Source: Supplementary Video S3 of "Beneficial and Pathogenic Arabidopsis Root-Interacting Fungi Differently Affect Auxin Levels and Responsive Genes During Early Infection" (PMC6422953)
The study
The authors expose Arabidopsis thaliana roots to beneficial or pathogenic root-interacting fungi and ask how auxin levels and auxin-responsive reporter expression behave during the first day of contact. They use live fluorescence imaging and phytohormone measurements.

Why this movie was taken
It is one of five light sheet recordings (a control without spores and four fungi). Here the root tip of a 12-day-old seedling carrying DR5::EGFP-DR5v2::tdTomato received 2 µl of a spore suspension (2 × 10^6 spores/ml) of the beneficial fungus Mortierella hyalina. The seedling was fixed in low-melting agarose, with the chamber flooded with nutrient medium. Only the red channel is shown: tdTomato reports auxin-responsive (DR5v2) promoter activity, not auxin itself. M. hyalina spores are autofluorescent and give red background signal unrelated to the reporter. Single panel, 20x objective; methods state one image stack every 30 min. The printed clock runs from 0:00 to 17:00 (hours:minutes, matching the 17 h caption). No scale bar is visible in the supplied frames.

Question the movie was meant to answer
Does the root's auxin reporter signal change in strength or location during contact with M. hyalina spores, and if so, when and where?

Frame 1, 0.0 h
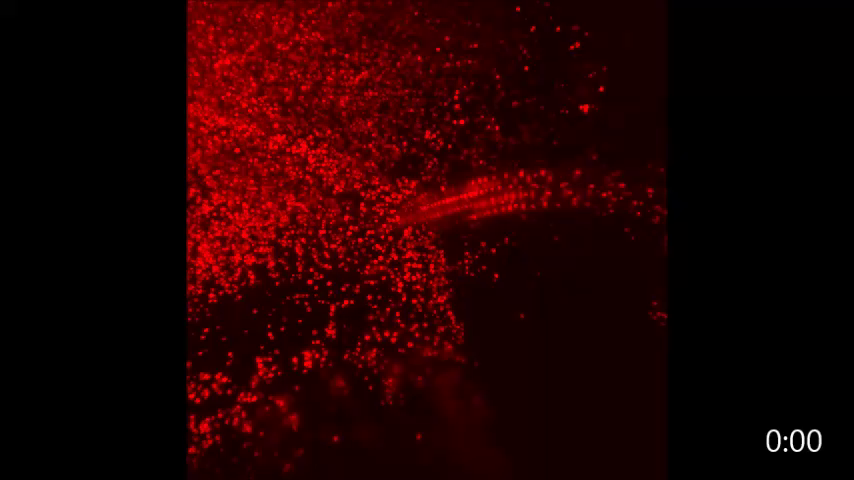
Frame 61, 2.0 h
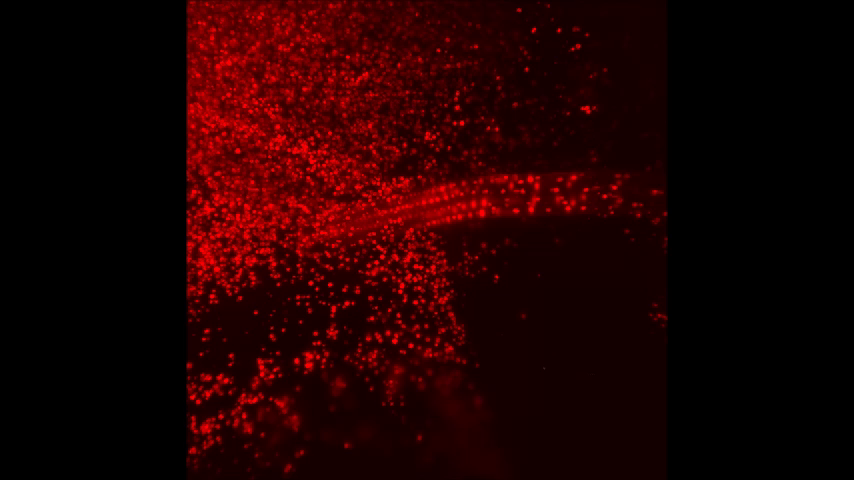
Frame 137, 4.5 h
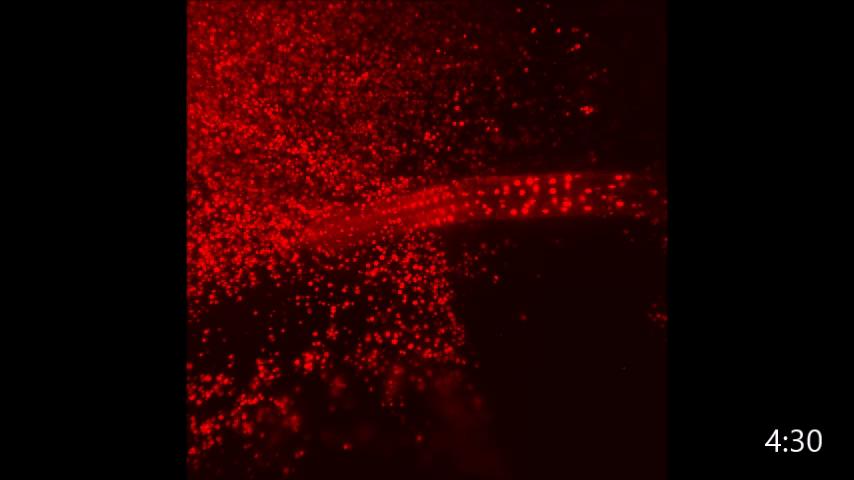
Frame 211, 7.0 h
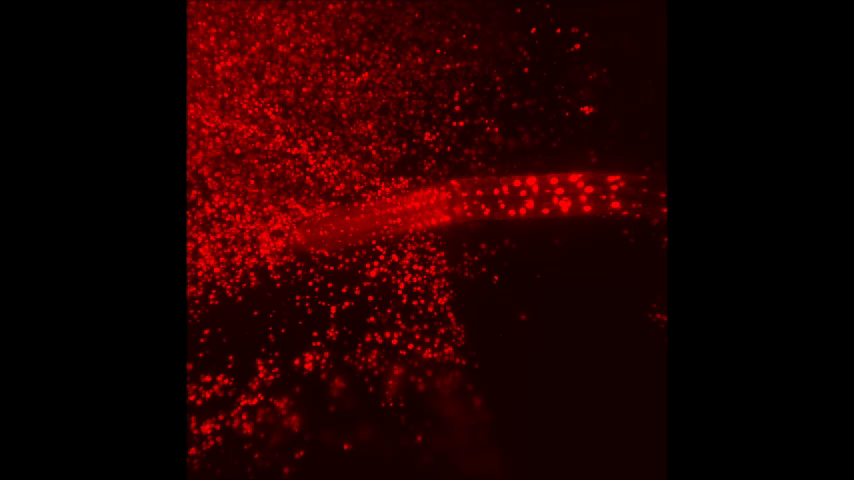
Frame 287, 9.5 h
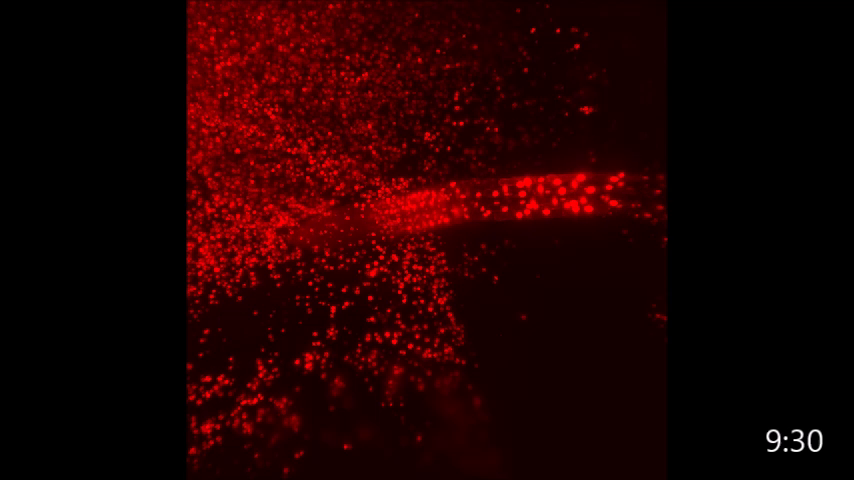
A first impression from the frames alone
Early reporter rise in older cells that are not themselves buried in spores. Seen: nuclei in the older part brighten almost in place from about 2:00, fastest to about 7:00, before the distal loss, while spores do not brighten. Earlier notes record that the study's spore-free root slows similarly but brightens there only after about 13 h. Inference: the response may be relayed from the contact zone by a mobile signal or redirected auxin flow. Accumulation of stable tdTomato in cells that stop diluting it could contribute, but slowing alone does not explain the difference in timing. One root per condition limits this.

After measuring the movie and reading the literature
Bright spores may hide an early root response
In the one filmed root given Mortierella hyalina spores, 19 of 26 tracked cell nuclei behind the tip became brighter for an auxin-response reporter between 2 and 6 hours, although the paper says this fungus prevents such activation; the cause is untested and the paper's whole-root curve may mostly follow the glowing spores.

The tests that would identify a cause cannot be run on these files: replicate roots, killed spores, filtrate, a constitutive reporter and transport inhibition. What follows is one root.

A root carrying an auxin-response reporter grew through Mortierella hyalina spores. The first reader noticed early brightening in its older part. This is partly confirmed. Between x 510 and 600, 26 of 28 nuclei were followed from 2 to 6 h; 19 of 26 rose by over 10%, median 1.31-fold. They hardly moved. Spores measured identically stayed at 1.00 and 0.99 and sharpness was constant, so focus and gain are poor explanations. The rise is local. Across the wider older root the median was 1.13, with 60% rising and 32% falling, and beyond x 600 the median was 0.86. It starts before 2:00, and display saturation prevents reading later per-nucleus change.

In the spore-free root, early change was small (1.06, 11 nuclei), but its range overlaps; its clear rise comes at 14-17 h (2.64, 14 nuclei). Piriformospora indica, with few visible spores, shows a strong early rise (3.08, 18 nuclei). Alternaria is ambiguous and Verticillium falls. Dense spore contact is therefore not needed in the P. indica root, but whether the M. hyalina root differs from normal variation is unsettled.

The proposed relay is untested. Off-root spores lie 25-46 pixels from responding nuclei. The weak shootward delay is not monotonic and follows decreasing spore density. Direct diffusion from the spores is simpler, and variation between roots is nearly as likely.

The paper gives the finding its interest. It states that M. hyalina prevents reporter activation, because the 'whole root' curve falls slightly. In this movie the whole-field mean also falls, to 87% at 17 h, yet the root mask holds only 13% of the signal. Off-root signal falls to 81%, while the root mask rises 1.30-fold and its older zone 1.82-fold. These display values include an offset and some overlapping spores. I infer, without proof, that the published curve may mostly follow spores; the authors' regions and 16-bit data are needed. The early tip increase and later decline they report are compatible with my tip region.

The nearest known result is in the same paper: early activation by P. indica. Contact-free fungal effects through auxin are known over days. What remains new is a local rise in one M. hyalina root, at odds with the paper's conclusion. It can be checked cheaply by re-measuring the existing stacks with a root-only mask.

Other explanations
1. Root-to-root variation or mounting and imaging stress, bringing forward the late rise seen in the control: about 35%. For: same kind of spread in the control at 14-17 h; overlapping early ranges; control and P. indica tips both slow within about 3 h. Against: P. indica is early and strong, the control is not. Needs replicates; cannot be run here.
2. Relay from the tip or redirected auxin flow (first reader): about 12%. For: half-rise 3.5 h at x 520 to 5.5 h at x 600. Against: not monotonic (3.5 h at x 620), distorted by saturation, and spore density falls in the same direction, so direct exposure fits equally. Needs NPA and local application; cannot be run here.
3. Stable tdTomato accumulating after growth stops: about 10% as main cause. For: growth slows early. Against: older control cells did not rise for about 12 h. Needs a constitutive reporter.
4. Focus, gain or spore drift: about 3%. Tested: spore ratios 1.00 and 0.99, sharpness constant.

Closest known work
Nearest: PMC6422953 (source, opened). Same line and assay; reports early activation by P. indica and a late spontaneous rise; states no activation for M. hyalina. Left as new: only the local rise at x 510-600 in the one M. hyalina root, and the suspicion that spores dominate its whole-root curve.
PMC3808330 (opened, passages): P. indica raises auxin and targets the maturation zone in Chinese cabbage; days, no live reporter.
PMC4639627 (opened, passages): Fusarium volatiles act via auxin transport and signalling (DR5::GUS, NPA) without contact; 7-14 days.
PMC5156394 (opened, passages): Oidiodendron soluble compounds change Arabidopsis roots without a DR5 change.
Abstracts only: PMC4346619 (Laccaria volatiles and lateral roots), PMC6219587 (Trichoderma, DR5 in root tips), PMC9392766 and PMC10671455 (M. hyalina; no auxin reporter mentioned in what was shown).

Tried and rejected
Focus or gain change: rejected. Repeated frames: one frame per stack used. Cell displacement: median -2 px. Fold sizes across movies are not compared as strengths, because display floors and scaling differ. A check returned nothing and was rerun as a check. Control tracking at 12-17 h kept only 3 of 15 nuclei (ratio 1.18); 14-17 h was used instead (14 of 34). Control at 2-8 h: 8 of 14 followed, ratio 0.66. M. hyalina literature searches found no second auxin-reporter study, within titles and abstracts of open papers only.

